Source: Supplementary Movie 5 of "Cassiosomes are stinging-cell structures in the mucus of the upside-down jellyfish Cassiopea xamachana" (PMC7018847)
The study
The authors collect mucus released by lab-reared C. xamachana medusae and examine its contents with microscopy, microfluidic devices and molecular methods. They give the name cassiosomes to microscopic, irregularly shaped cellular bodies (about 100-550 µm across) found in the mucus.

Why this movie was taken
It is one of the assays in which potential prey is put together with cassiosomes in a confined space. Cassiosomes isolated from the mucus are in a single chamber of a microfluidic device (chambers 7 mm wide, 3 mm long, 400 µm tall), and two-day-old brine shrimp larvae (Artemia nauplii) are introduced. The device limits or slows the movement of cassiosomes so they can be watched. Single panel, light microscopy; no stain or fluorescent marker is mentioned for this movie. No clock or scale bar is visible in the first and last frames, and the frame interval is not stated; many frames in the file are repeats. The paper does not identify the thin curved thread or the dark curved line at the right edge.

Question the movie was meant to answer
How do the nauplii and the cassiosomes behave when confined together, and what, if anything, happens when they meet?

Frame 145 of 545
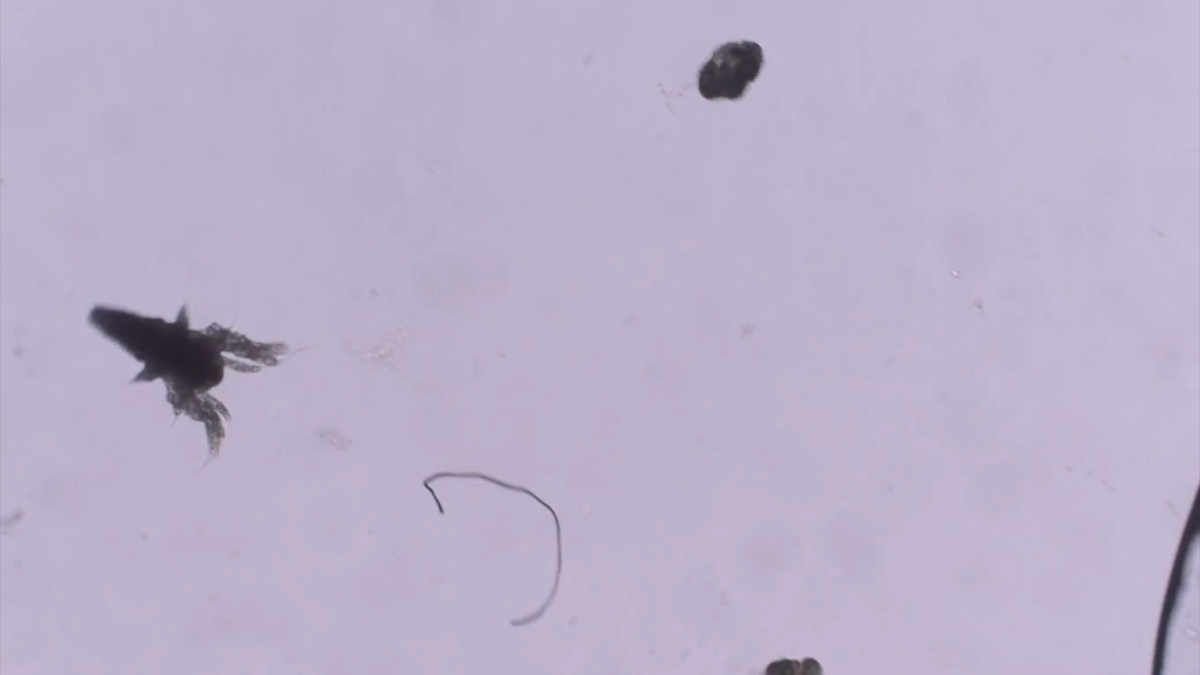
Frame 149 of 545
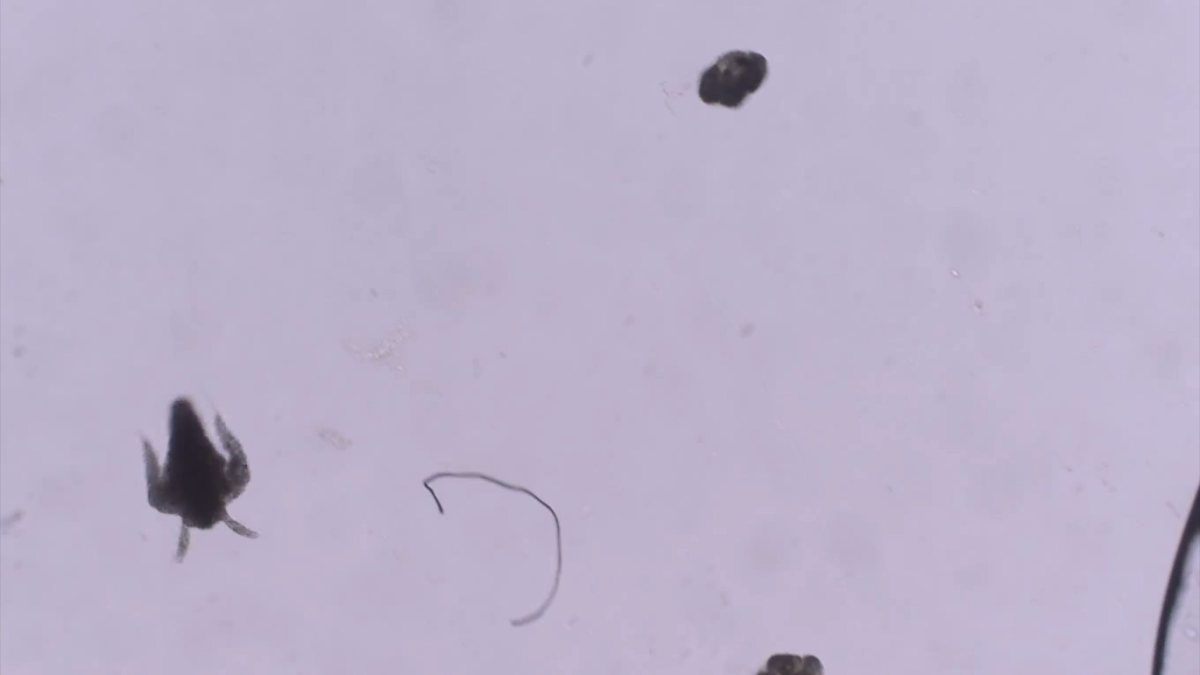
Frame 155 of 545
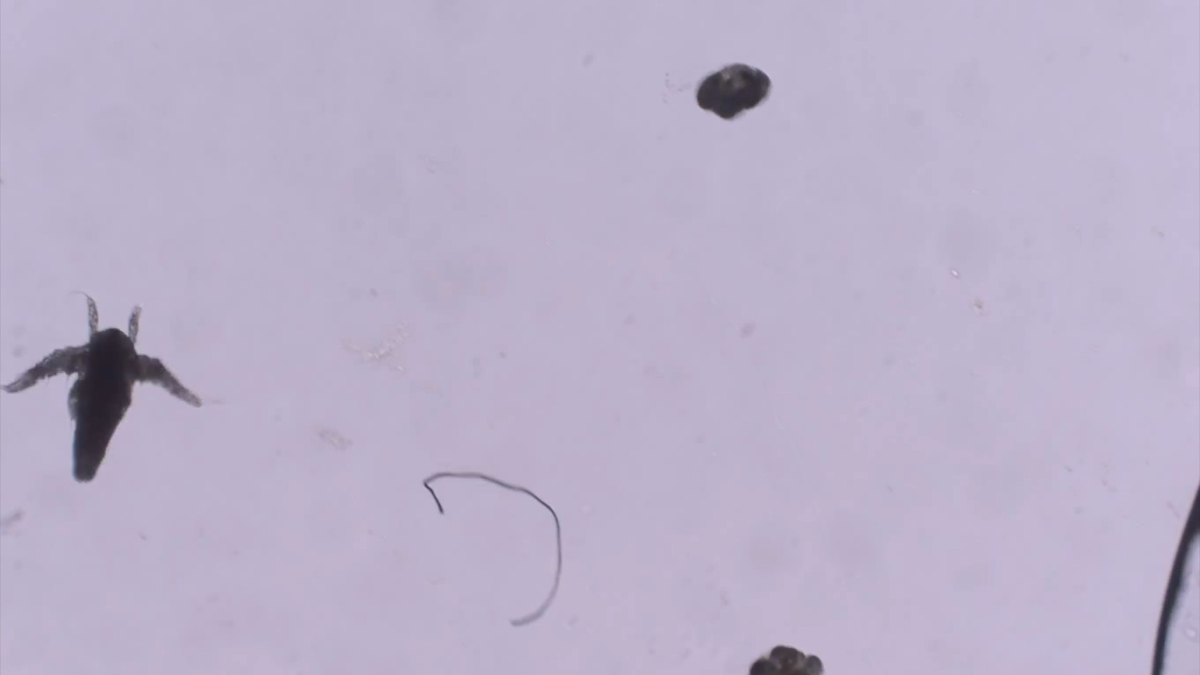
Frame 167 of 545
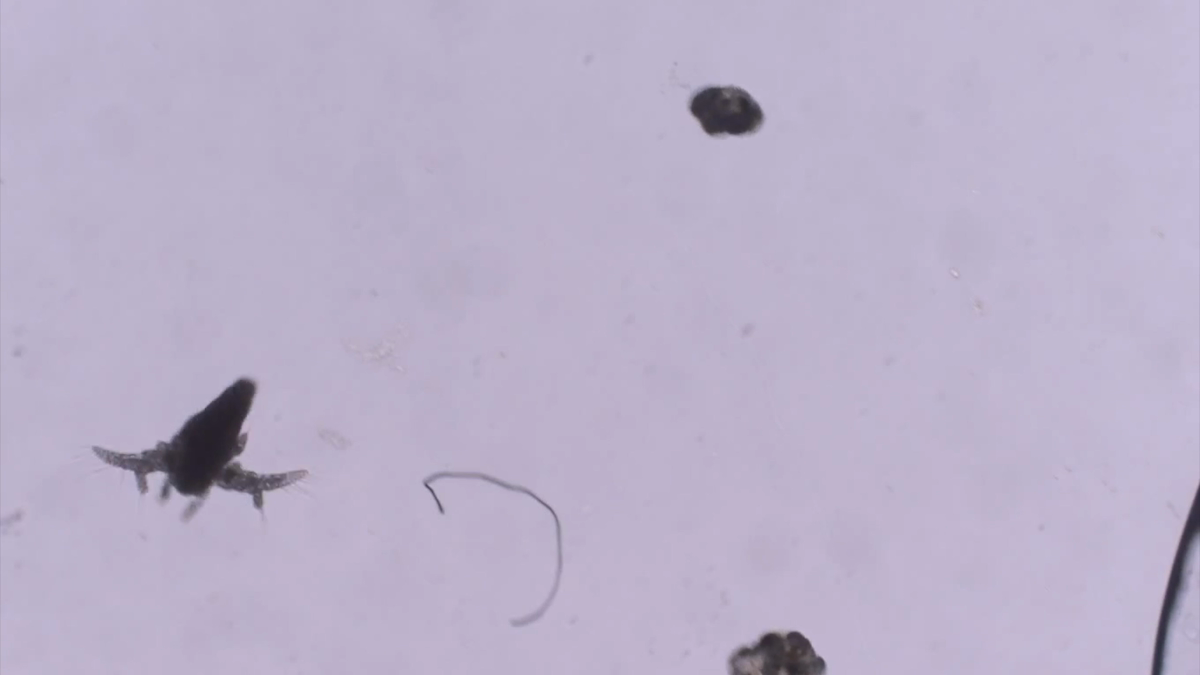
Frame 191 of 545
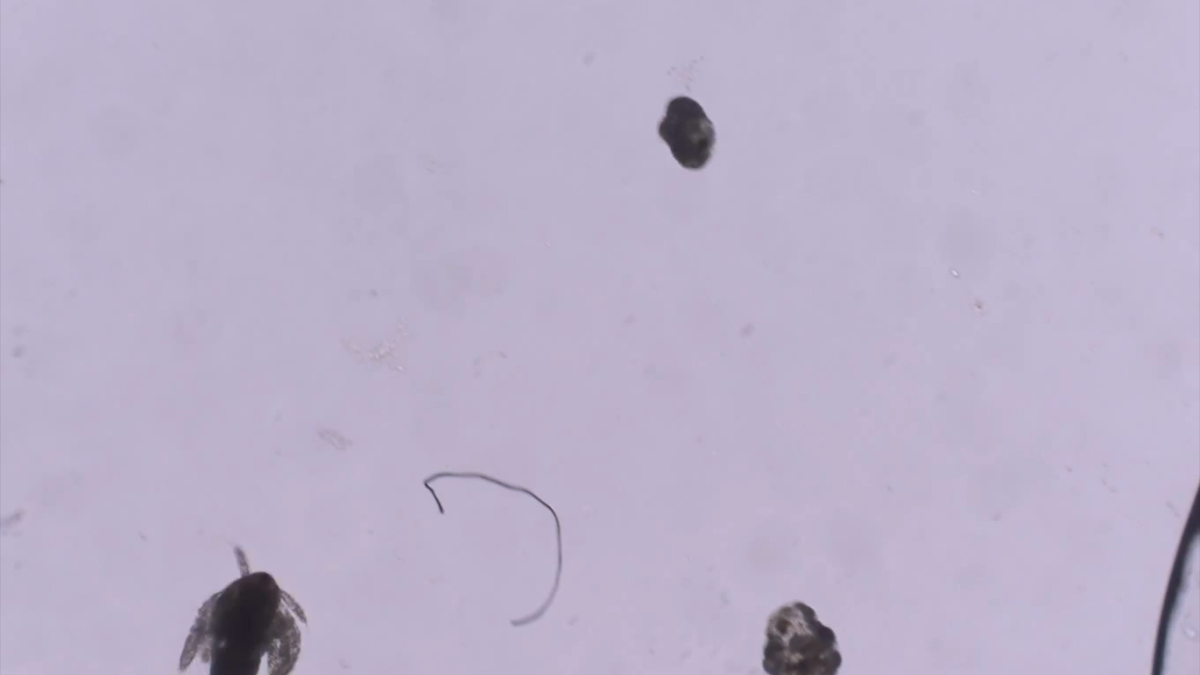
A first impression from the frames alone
The free cassiosome's travel direction stays fixed to its own body, even after the larva's pass spins it. The faint wisp serves as a body-fixed pointer. In sampled frames from 145 to 213 the wisp swings clockwise while the creep direction swings from toward the chamber interior, then sideways, then back, so travel stays roughly 80-105 degrees from the wisp. The pass at about 211-214 turns the body sharply. By 224-247 the creep direction has turned too, and it again lies at roughly the same angle to the wisp; 321-326 fits as well. An outside current has no reason to follow a body that has just been spun, so this is stronger evidence for built-in, polarised propulsion than slow opposite drifts. It suggests a lasting front or an asymmetric ciliary field on a lump of shed tissue.

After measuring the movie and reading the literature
Knocked cassiosome keeps swimming with same side forward
In one movie, a loose clump of stinging jellyfish tissue circles with nearly the same side leading before and after a shrimp larva knocks it (one event), which fits the authors' report that these clumps swim with their own cilia, although a local current was not directly ruled out.

First, what was not tested. No tracer beads surround this body and its cilia are not visible, so neither the local flow nor the cause of motion is measured here. The knock is one event in one cassiosome.

The cassiosome is a small lump of shed jellyfish tissue with a faint wisp attached. Wisp and outline turn together before the pass, so the wisp is a usable pointer. Before the larva arrives the lump follows a circle of radius 46 px, rms error 0.23 px. Over 22 distinct frames travel lies 80-95 degrees from the wisp, mean 88.

The larva reaches it at frame 211. By 214 it has moved 42 px and been spun, probably also tipped, since its outline changes. Other movers continue normally, so this is a real knock. Over the next 12 frames the angle is 86-108 degrees, mean 97. Speed falls about fourfold, but turning per distance is 1.19 against 1.30 degrees per px before. So the observation holds approximately. Against a strict lock, the angle may shift by 9 degrees, the long axis drifts by 35, and in the four-frame second clip the body turns 30 degrees while heading turns 3.

The inference drawn from the knock is weaker than claimed. The lump was pushed round its own circle and turned by a similar amount. Its new arc has nearly the old centre, so a fixed eddy predicts the same heading. A distant speck also circles clockwise. 

Movie 1, without a swimming larva, gives broader support. Five of seven cassiosomes with measurable paths hold the angle, SD 3-9 degrees; one turns 412 degrees in body and 416 in heading. Neighbours turn in opposite senses. The two 'random' movers show no clear lock, and drift correction did not settle them.

The simplest account, inferred, is ciliary self-propulsion with an uneven drive: steady push plus steady torque makes circles with one side leading. The paper already reports circling and propelling cilia, shows ciliary patches, and attributes motility to cilia. It also reports reversal, which argues against a permanent front. I found no body-frame measurement in its text, Figs 2-5 or Supplementary Fig. 1. Ciliated human-cell aggregates show the same principle and have been measured the same way.

This is a modest new case of a known kind. Whether the direction lasts, and whether the speed-up is a response or wake, remain open; beads and live cilia imaging would decide.

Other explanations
1. Standing eddy. For: the post-pass arc is centred at (689,84), within 3 px of the old centre; instantaneous centres assuming R=46 scatter over 682-697, 86-95. A place-fixed clockwise flow predicts the new heading too, and keeps one side forward in steady motion. A speck also circles clockwise, about 350-550 px away; whether inert or swimming is unknown. Against: after an arbitrary spin the old angle would be matched this closely about 1 time in 20, but the knock may not be arbitrary, as it moved and turned the body by similar amounts; fourfold speed decay at constant curvature; orbit barely larger than the body; flow should die fast in a 400 um chamber (inference); opposite senses in one field in Movie 1. Likelihood 0.10.
2. Larval wake. May account for the high speed at 214-226; not for steady motion before or at 235-247. As full explanation 0.03.
3. Wisp merely streaming. It lies at about 90 deg to motion and turns with the body outline before the pass. 0.02.
4. Stage drift, splice or repeats. Thread static, other movers continuous. Below 0.01.

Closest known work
Nearest: PMC7018847 (source, opened): same bodies, circling and propelling cilia, qualitative. Nearest in method: PMC11888266 AggreBots (opened): translation, axis rotation and curvature (rotation/speed) of ciliated aggregates. PMC10811512 Anthrobots (opened): circling of ciliated human airway spheroids linked to ciliary asymmetry across the movement axis. PMC10826341 (opened): C. andromeda cassiosome motility attributed to cilia; no trajectories in the passages read. PMC4877951 nematosomes (opened): motile cilia; no heading analysis in the passages read. PMC8187229 (abstract only): model multi-ciliated swimmers. Left as new: the body-frame numbers for cassiosomes and one knock event.

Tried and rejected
Wisp detection failed at several frames in a check (202-209, 214, 218, 226) and was redone; 209 and 211 are excluded (jump-contaminated heading, failed wisp). First Movie 1 segmentation found nothing, replaced; the Circle body needed a larger search radius. Debris-based drift correction for the random movers was jumpy and did not settle them. The lower cassiosome is cut by the frame edge, so no body-frame test. Tracer search found one moving speck only; Movie 1 debris far from the bodies is mostly still but may be stuck to glass.

